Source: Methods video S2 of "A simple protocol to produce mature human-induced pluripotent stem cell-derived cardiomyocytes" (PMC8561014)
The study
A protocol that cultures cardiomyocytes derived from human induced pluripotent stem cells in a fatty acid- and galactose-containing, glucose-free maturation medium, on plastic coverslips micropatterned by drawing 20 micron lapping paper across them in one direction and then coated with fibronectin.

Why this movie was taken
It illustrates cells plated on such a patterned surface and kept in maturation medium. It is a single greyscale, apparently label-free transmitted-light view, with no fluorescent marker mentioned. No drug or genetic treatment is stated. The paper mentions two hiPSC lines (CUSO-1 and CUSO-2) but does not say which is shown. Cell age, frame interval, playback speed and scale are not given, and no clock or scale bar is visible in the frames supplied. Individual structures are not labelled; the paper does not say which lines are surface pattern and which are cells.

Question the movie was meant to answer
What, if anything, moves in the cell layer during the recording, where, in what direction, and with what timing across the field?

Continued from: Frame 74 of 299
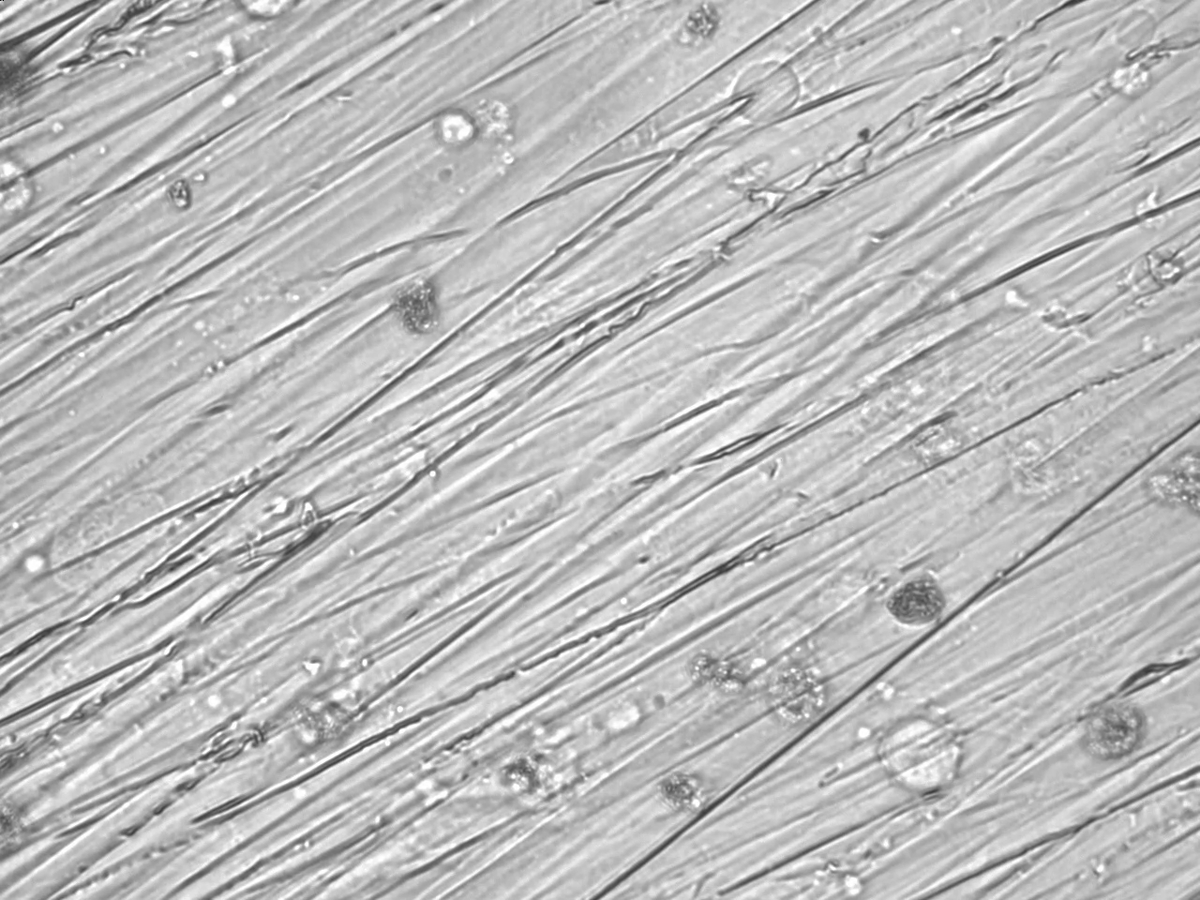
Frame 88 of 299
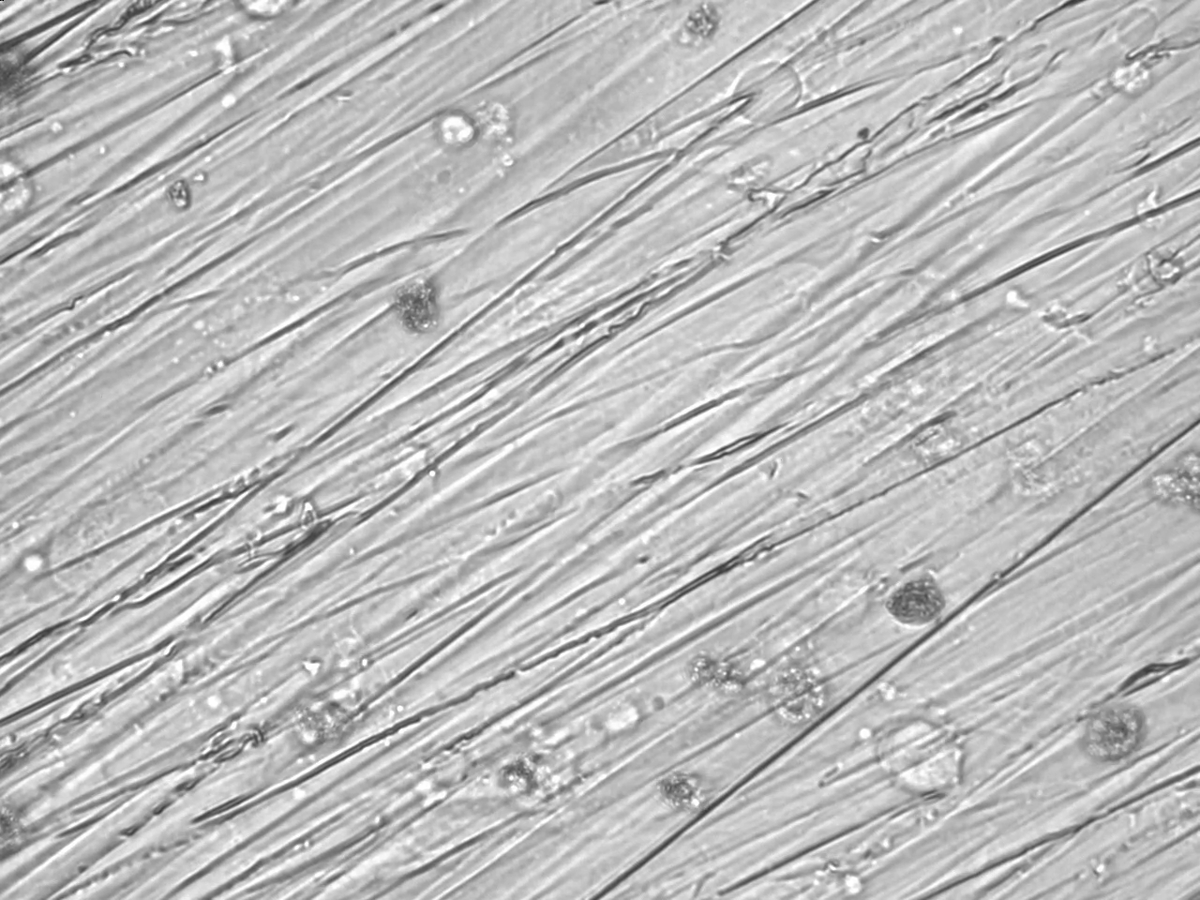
The cardiomyocyte layer beats again, across the whole field, starting at frame 75. Most textured parts of the layer begin to move within one frame. The bodies are pulled along the same paths as in the previous beat, hold near their greatest displacement for several frames, and have made about half of their return by frames 86 to 88. The granular patch at the right edge even overshoots its resting place as it recoils. The scratch-like line stays fixed.

The same bodies moving in the same directions each time means that the same cells shorten between the same anchors. Excitation is therefore probably reaching the layer through stable gap-junction connections, although voltage was not recorded.

This beat is about a sixth weaker than the one that began 34 frames earlier. A shorter rest could leave less calcium ready for release, but two beats cannot establish that.

The pale rounded cell, which had twitched just before, does not round up again as the layer contracts; it becomes angular, probably stretched by its neighbours. A cell still refractory from its own recent twitch would behave this way.

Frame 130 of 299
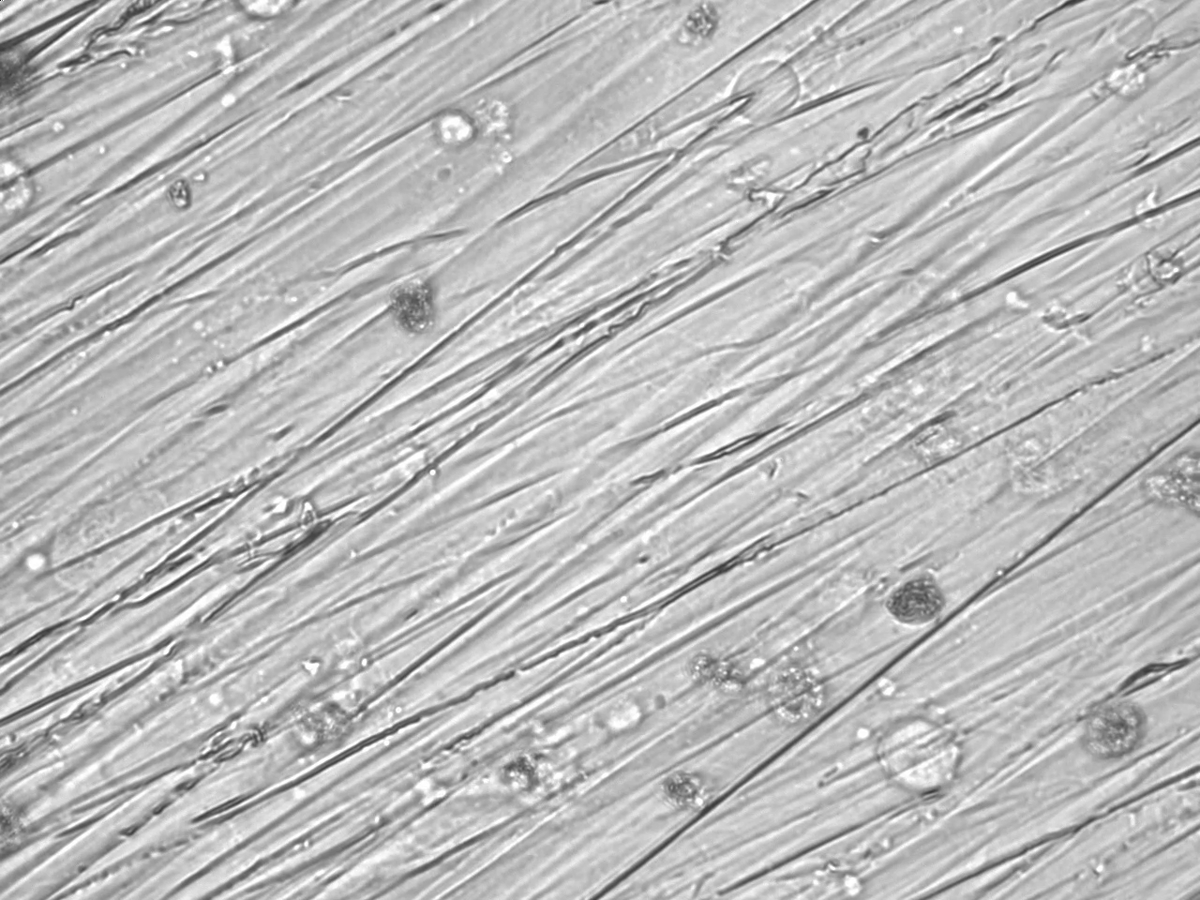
The cardiomyocyte layer relaxes, rests for about 30 frames, and has just started another beat as the interval ends. The last recoil fades by about frame 96 to 100. The layer then stays still until frame 129, when about three quarters of the field moves in a single frame. By frame 130 the right-edge patch and the dark granular body in the upper left have been drawn toward the lower left or left, and the bright left-edge body up the axis to the right, while the straight line holds still. These opposed shifts along the grooves fit aligned cells shortening between anchors.

This beat comes 54 frames after the previous one, against 34 before that, so the layer's rhythm is irregular. Spontaneous firing that depends on slow diastolic depolarisation can vary from beat to beat, although no voltage was measured.

The pale rounded cell twitches alone near frame 112, with no response from its neighbours, and rounds up again at frame 129 together with the layer. It can therefore fire by itself without driving the layer, yet may be driven by it once it has recovered. A mechanical tug at beat onset is the alternative.

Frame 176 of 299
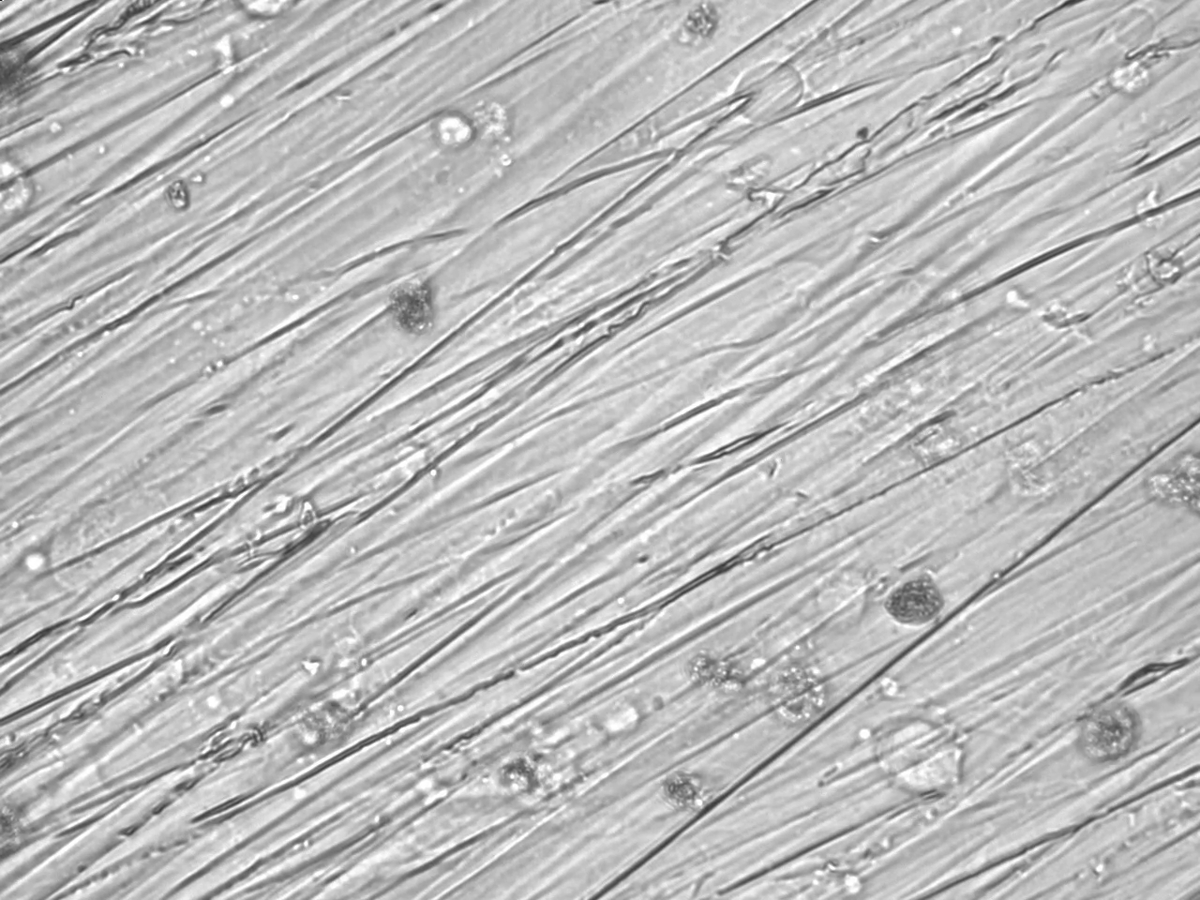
The cardiomyocyte layer finishes one strong beat, rests, and is still contracted in the next as the interval ends. The beat that began at frame 129 is the largest so far, about 30 per cent greater than the one before it. It peaks around frames 133 to 138, and the layer is halfway relaxed by about 141. A new beat starts across the field at frame 165, after 36 frames, and is nearly a fifth smaller. At frame 176 the upper-left granular body and the one beside the spindle-shaped strand remain displaced, while the right-edge patch is already recoiling.

The strongest beat followed the longest pause and the weaker ones followed short pauses. Heart muscle often behaves this way, because a longer diastole gives calcium stores and release channels more time to recover before the next action potential. That is probable here, but calcium is not imaged.

The pale rounded cell begins to round up at frame 164, one frame before the layer visibly moves, then is pulled angular as the beat develops. The long strands keep their kinks and spacing, which fits fixed surface texture.

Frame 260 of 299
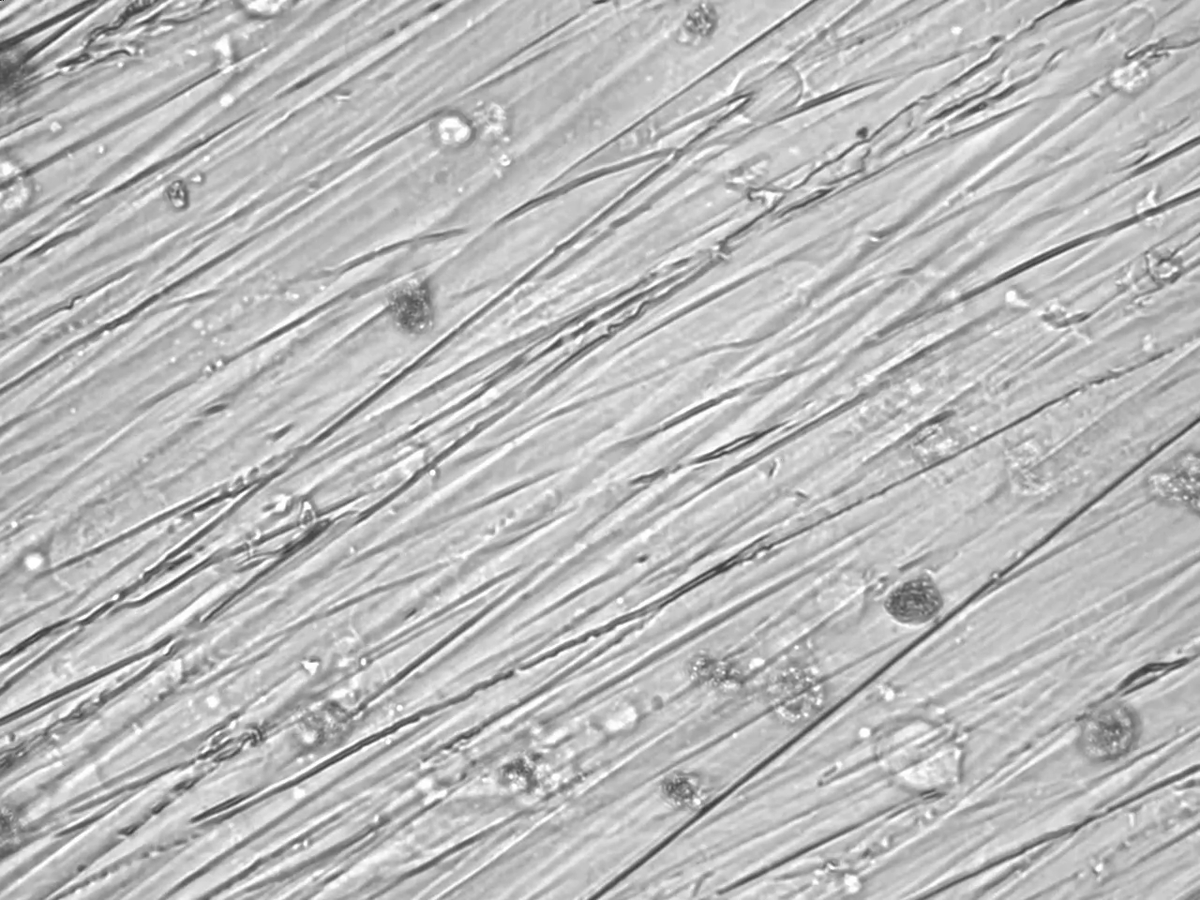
The cardiomyocyte layer relaxes and then beats twice more, starting at frames 209 and 248. Each beat again begins across the field within a frame or two, moves the same bodies along the same paths on the shared axis, and is halfway relaxed about 12 frames later; at frame 260 the second is in that recoil. The spacing of 44 and then 39 frames is steadier than before. The beat after the longer wait is slightly stronger, consistent with recovery of calcium release during diastole.

The pale rounded cell keeps its own rhythm beside this. It twitches alone near frames 189 and 242, and neither twitch moves the surrounding layer. It also rounds up as the layer starts its beat at 209, about 20 frames after its own twitch, but not at 248, only six frames after one. That pattern fits an excitable cell that the layer can activate only when it is no longer refractory, whereas its own small current cannot bring the layer to threshold. Changes in how it is pulled by neighbours remain an alternative.

The layer has not remodelled: strands keep their kinks, and no rounded body is lost.

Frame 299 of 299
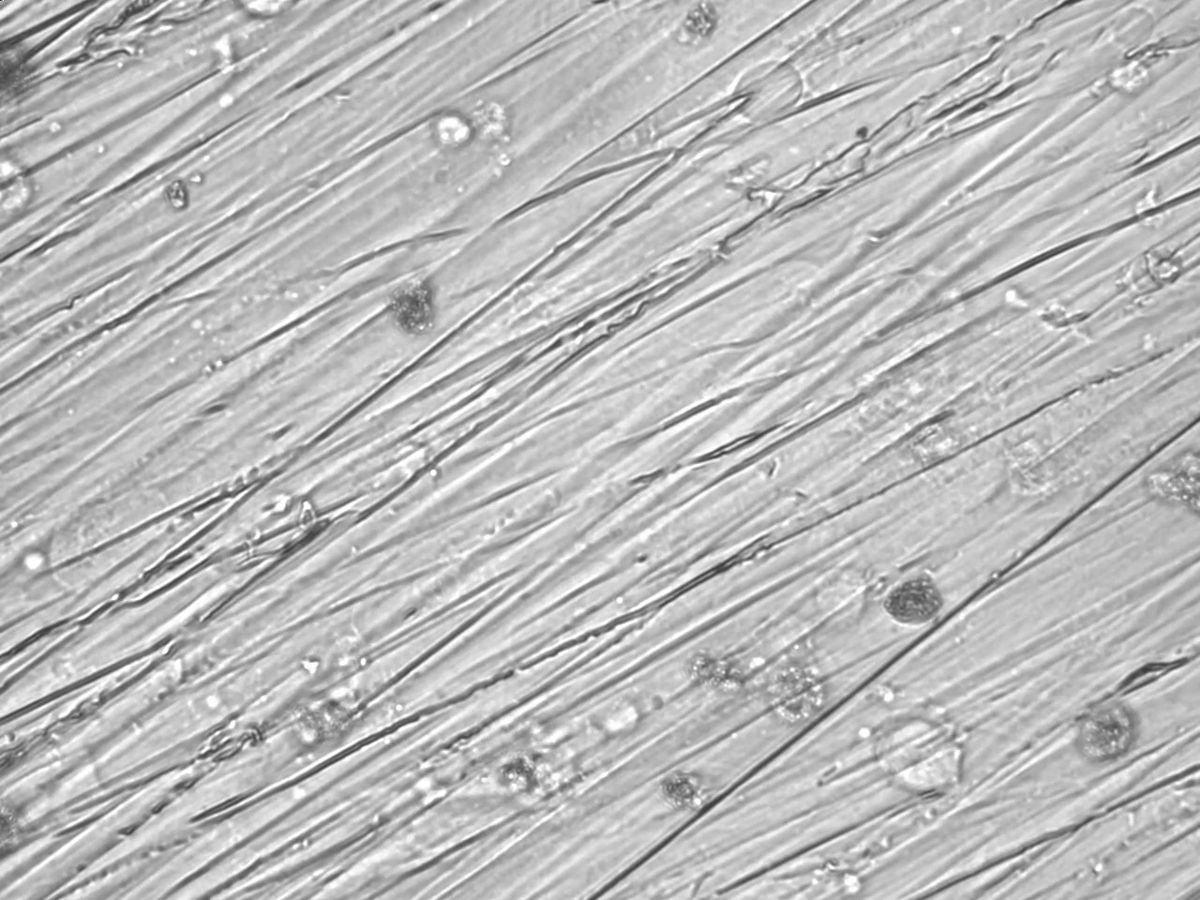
The cardiomyocyte layer finishes relaxing, rests, and is halfway through recovery from one more beat when the recording stops. Recoil is largely over by about frame 265. The next contraction starts at frame 288, 40 frames after the previous one, in about three quarters of the field within one frame. The granular body beside the dark spindle-shaped strand and the right-edge patch are drawn down or along the axis by frame 293, while the bright left-edge body moves up it. By frame 299 most are on their way back. The line holds still.

The return at nearly the same spacing as the last two cycles supports a spontaneous rhythm that has become fairly regular. Calcium clearance would account for the recoil and renewed release for the pull, although calcium was not measured.

The pale rounded cell twitches alone at frame 279, nine frames before this beat, and shows only a trace of extra rounding when the layer contracts. A partly recovered cell would respond that weakly. The simultaneous start elsewhere leaves no visible direction for the spread of excitation, which is probably too fast for this frame rate.

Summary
These hiPSC-cardiomyocytes beat spontaneously as a coordinated layer. The movie opens as an earlier beat relaxes, then shows seven more, starting at frames 41, 75, 129, 165, 209, 248 and 288; the last is about half relaxed at the end. In each, granular bodies and patches across the field are pulled along the scratches for several frames and have moved halfway back about 12 frames after onset. An action potential, calcium release and myosin pulling on actin would explain this, but none was imaged. The straight line and long kinked strands stay fixed, so they are probably scratched plastic. One pale rounded cell near the lower edge also twitches by itself. Frames 14 to 20 contain a whole-field knock, and the view drifts slowly; neither is contraction. The layer did not visibly remodel.

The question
About half the field moves measurably in each beat, against under 1% in a matched resting interval. The largest shifts are about a tenth of a body's width. Motion lies within a few degrees of the scratch axis but is opposed in different places: the upper-left body, right-edge patch and body beside the spindle-shaped strand go left or down the axis, while the left-edge bright body and the dark body touching the line go up it. Onsets are 34 to 54 frames apart, and 36 to 44 after frame 129. Most moving regions start within one or two frames, with no consistent direction of spread. In other hiPSC-cardiomyocyte sheets excitation travels at about 0.2 m/s, and contraction can start at several sites (PMC7511828), so conduction was probably too fast to see. Beat rate in seconds remains unknown.

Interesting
1. The pale cell has its own rhythm. It twitches alone near frames 12, 71, 112, 189, 242 and 279, and none of seven other bodies checked shows repeated off-beat twitches. It also rounds up with, or one frame before, the layer at 41, 129, 165 and 209, but not clearly when its own twitch came 4 to 9 frames earlier. A small cell that cannot drive the layer, yet is driven by it when not refractory, would fit. Confidence is high for the twitches, low for the coupling. Voltage or calcium dye, with local stimulation of that cell, would test it.

2. Beat strength follows the preceding interval. Across the six measured intervals, mean displacement ranks exactly with waiting time: weakest after 34 frames, strongest after 54, about 30% apart. Recovery of calcium release during diastole is the likely cause. Confidence is moderate, because there are only six intervals and a few bodies do not follow the trend. Pacing at set intervals during calcium imaging would test it.

3. Distant bodies start together although the strands between them are still. Electrical coupling through thin cells between scratches is likely; mechanical pulling could contribute. Small timing differences of about a frame recur in the same places, which may reflect local stiffness rather than conduction. Confidence is moderate. Faster voltage imaging, with a gap-junction blocker compared against a myosin inhibitor, would separate these.

